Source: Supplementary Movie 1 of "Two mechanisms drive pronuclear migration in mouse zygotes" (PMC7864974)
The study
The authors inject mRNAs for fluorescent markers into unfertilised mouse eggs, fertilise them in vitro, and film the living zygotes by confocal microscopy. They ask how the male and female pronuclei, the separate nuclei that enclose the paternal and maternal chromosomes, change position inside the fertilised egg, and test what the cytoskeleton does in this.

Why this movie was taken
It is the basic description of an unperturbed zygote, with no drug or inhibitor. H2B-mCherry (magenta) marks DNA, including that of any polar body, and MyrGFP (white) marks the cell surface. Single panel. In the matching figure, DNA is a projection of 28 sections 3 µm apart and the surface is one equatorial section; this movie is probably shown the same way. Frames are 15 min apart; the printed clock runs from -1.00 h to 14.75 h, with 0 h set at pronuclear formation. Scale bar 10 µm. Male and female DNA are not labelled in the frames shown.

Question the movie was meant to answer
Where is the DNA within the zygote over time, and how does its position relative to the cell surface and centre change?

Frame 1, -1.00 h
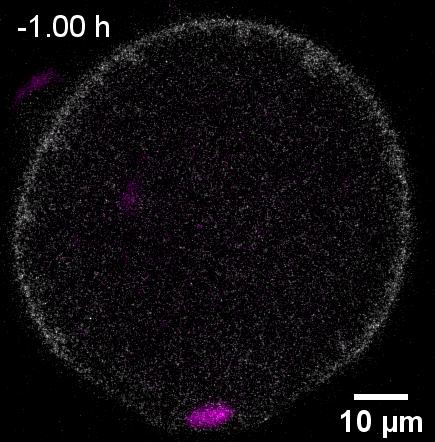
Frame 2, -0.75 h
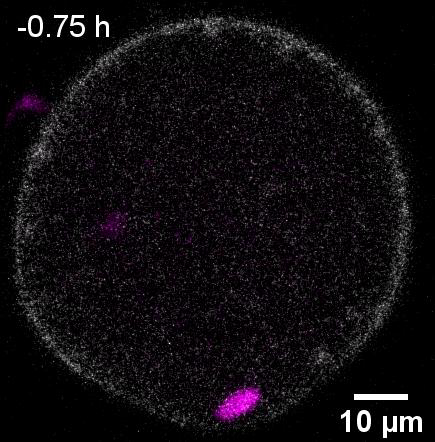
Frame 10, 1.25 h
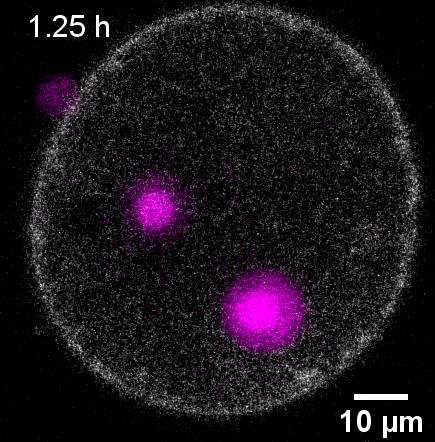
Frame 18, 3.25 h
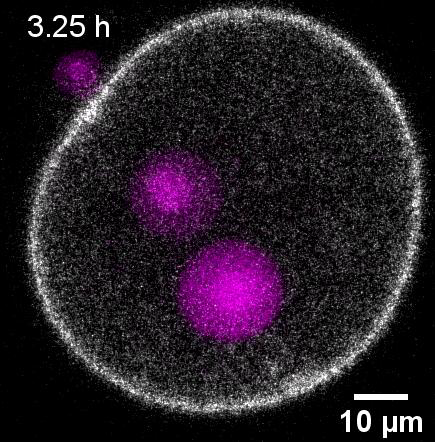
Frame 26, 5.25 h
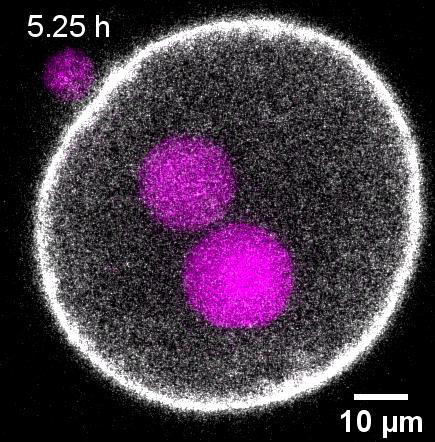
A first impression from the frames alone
Both pronuclei lose a compact H2B-rich core within about an hour of each other, despite different size and origin. Each pronucleus carries one rounded core, roughly 7 to 9 µm wide, inside a faint halo from about 0.75 to 1.25 h onward. Both cores start fading near 3.0 h and are gone by about 3.75 h (male) and 4.25 h (female). The near-synchrony suggests a shared cytoplasmic timer. The notes read the core as chromatin around a nucleolus precursor body (NPB). An alternative is that the body itself stores H2B: the oocyte protein NPM2 is a histone-binding chaperone reported in these bodies. In that case the fading would be release of stored histone, perhaps near replication onset. A projection cannot tell a filled body from a chromatin shell.

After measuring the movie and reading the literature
Histone-rich droplets fade in both new pronuclei
In newly fertilised mouse eggs carrying tagged histone H2B, bright round bodies inside each pronucleus merge into one core in most cases, and in all five eggs timed this core lost contrast roughly 3 to 4.5 hours after pronuclei formed, often but not surely at the same time in the two nuclei.

Not tested, and not testable here: whether the bodies contain NPM2 or lack DNA, whether loss coincides with replication, and whether untagged H2B behaves likewise. All H2B images are projections.

After fertilisation each parental pronucleus builds nucleolus precursor bodies (NPBs), dense droplets that do not yet make ribosomes. This movie used tagged H2B to follow DNA, but the label also picks out round bodies.

In Movie 1, both pronuclei go from bright lobes to one core, about 7 um wide in the male and 6 um in the female. From about 3 h both cores lose brightness while the surrounding nucleoplasm and total signal rise, so bleaching or focus does not explain it. Core contrast is half gone at 3.22 h (male) and 3.35 h (female).

H2B-bright bodies appear in 5 of 5 other movies opened. In one zygote with H2B-eGFP, at least four bodies become one sphere between 45 and 48 min. Three of three profiled pronuclei lack a bright rim. This favours a filled droplet over a chromatin shell. NPM2-labelled NPBs are already known to fuse in this way (PMC6101414); H2B brightness and its loss are what remain new. Two females, one under nocodazole and one with Rab11a-S25N, stayed lobed for hours, so a single core is not universal.

Timing is the weaker part. Five of seven zygotes in the long movies gave both pronuclei. By core/ring ratio the pairs agree within 0.26 h in 5 of 5, while eggs differ from one another by 0.66 h on average (p=1/120). But saturation affects two of these zygotes, leaving three pairs (r=0.88), and the absolute excess in a check puts male and female about 1 h apart in 2 of 5. Synchrony to minutes therefore holds clearly in Movies 1 and 3 and is measure-dependent in Movie 20. Treatments are mixed and time zero is shared. A common timer is possible, not shown.

The simplest account is that NPBs temporarily take up tagged H2B, then lose it as the nucleoplasm fills. This may be natural storage or merely surplus injected histone; the data cannot tell.

The source paper shows the cores in figures (Fig. 1a) and does not mention them in the passages read; Figs 2, 3, 6, 9 and 10 and the supplements were not opened. Seven searches found no report of the loss, but a likely paper was closed to me. The deciding test is single sections of H2B with NPM2, a DNA dye and EdU across H2B doses, plus endogenous H2B staining.

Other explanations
(a) Chromatin shell around the NPB that spreads: against, no rim in 3 of 3 profiles and merging within 3 min; for, all H2B images are projections and the SiR-DNA projection in Fig. 4c is also brighter in the middle. Fig. 5e, single-section SiR-DNA, shows small dark holes in one male pronucleus, only suggestive at that resolution. About 0.2. (b) Surplus injected histone parks in NPBs: fits everything and cannot be separated from natural storage; about 0.5 within the main explanation. (c) Only nucleoplasm brightens: against in Movie 1, where absolute core signal falls; in Movie 20 Rab11a-DMSO male the excess declines slowly from 0.75 h (117 to 66), so a discrete release is not clear there. (d) Bleaching or focus: against, total signal rises. (e) Independent fixed clocks per nucleus: the ratio timing speaks against, the absolute-excess timing in 2 of 5 zygotes speaks for some independence. (f) Saturation: Movie 20 nocodazole male 44%, female 20%; Movie 3 S25N male 25% of pixels.

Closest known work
PMC6101414 (opened, keyword passages) is nearest: in live mouse zygotes, several EGFP-NPM2-labelled NPBs form and fuse into one, with H2B-mCherry co-imaged as chromosome label. So several bodies merging into one is known. Left as new, if it holds: H2B brightness of the bodies themselves and its later loss. PMC12091869 (opened, review passages): NPM2 is the major NPB protein, DNA surrounds NPBs; no H2B release in passages returned. PMC5440048 (opened, passages): eGFP-H2B zygotes at 8-12 h after insemination; no such core in passages returned. Abstracts only: PMC6165600 (H2B-ECFP in somatic nucleoli), PMC4997359 and PMC5738438 (nucleoplasmin stores and releases H2A-H2B), PMC8321678 (perinucleolar H3.1/H3.2 and replication timing). Ogushi 2017 (PMC6139372), a likely place for this, could not be opened.

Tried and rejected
Otsu counting in Movie 5 merged touching bodies; its volumes are not used. The two-disc fit to fused frame 18 was wrong and the radial profile replaced it. Two quadrants of Movie 20 failed. One ring value in a check (female, 0.75 h) was undefined. Half-loss depends on the measure and end window: with the shorter, unsmoothed series of a check the Movie 3 S25N pair is about 0.4 h apart instead of 0.11 h, and its female ratio had reached only 1.96 at the end of the longer series. The ratio was chosen before the permutation test, but no other measure was put through that test. Half-loss did not rank with nucleoplasm brightness at 2 h, but display scaling may differ, so dose remains open.

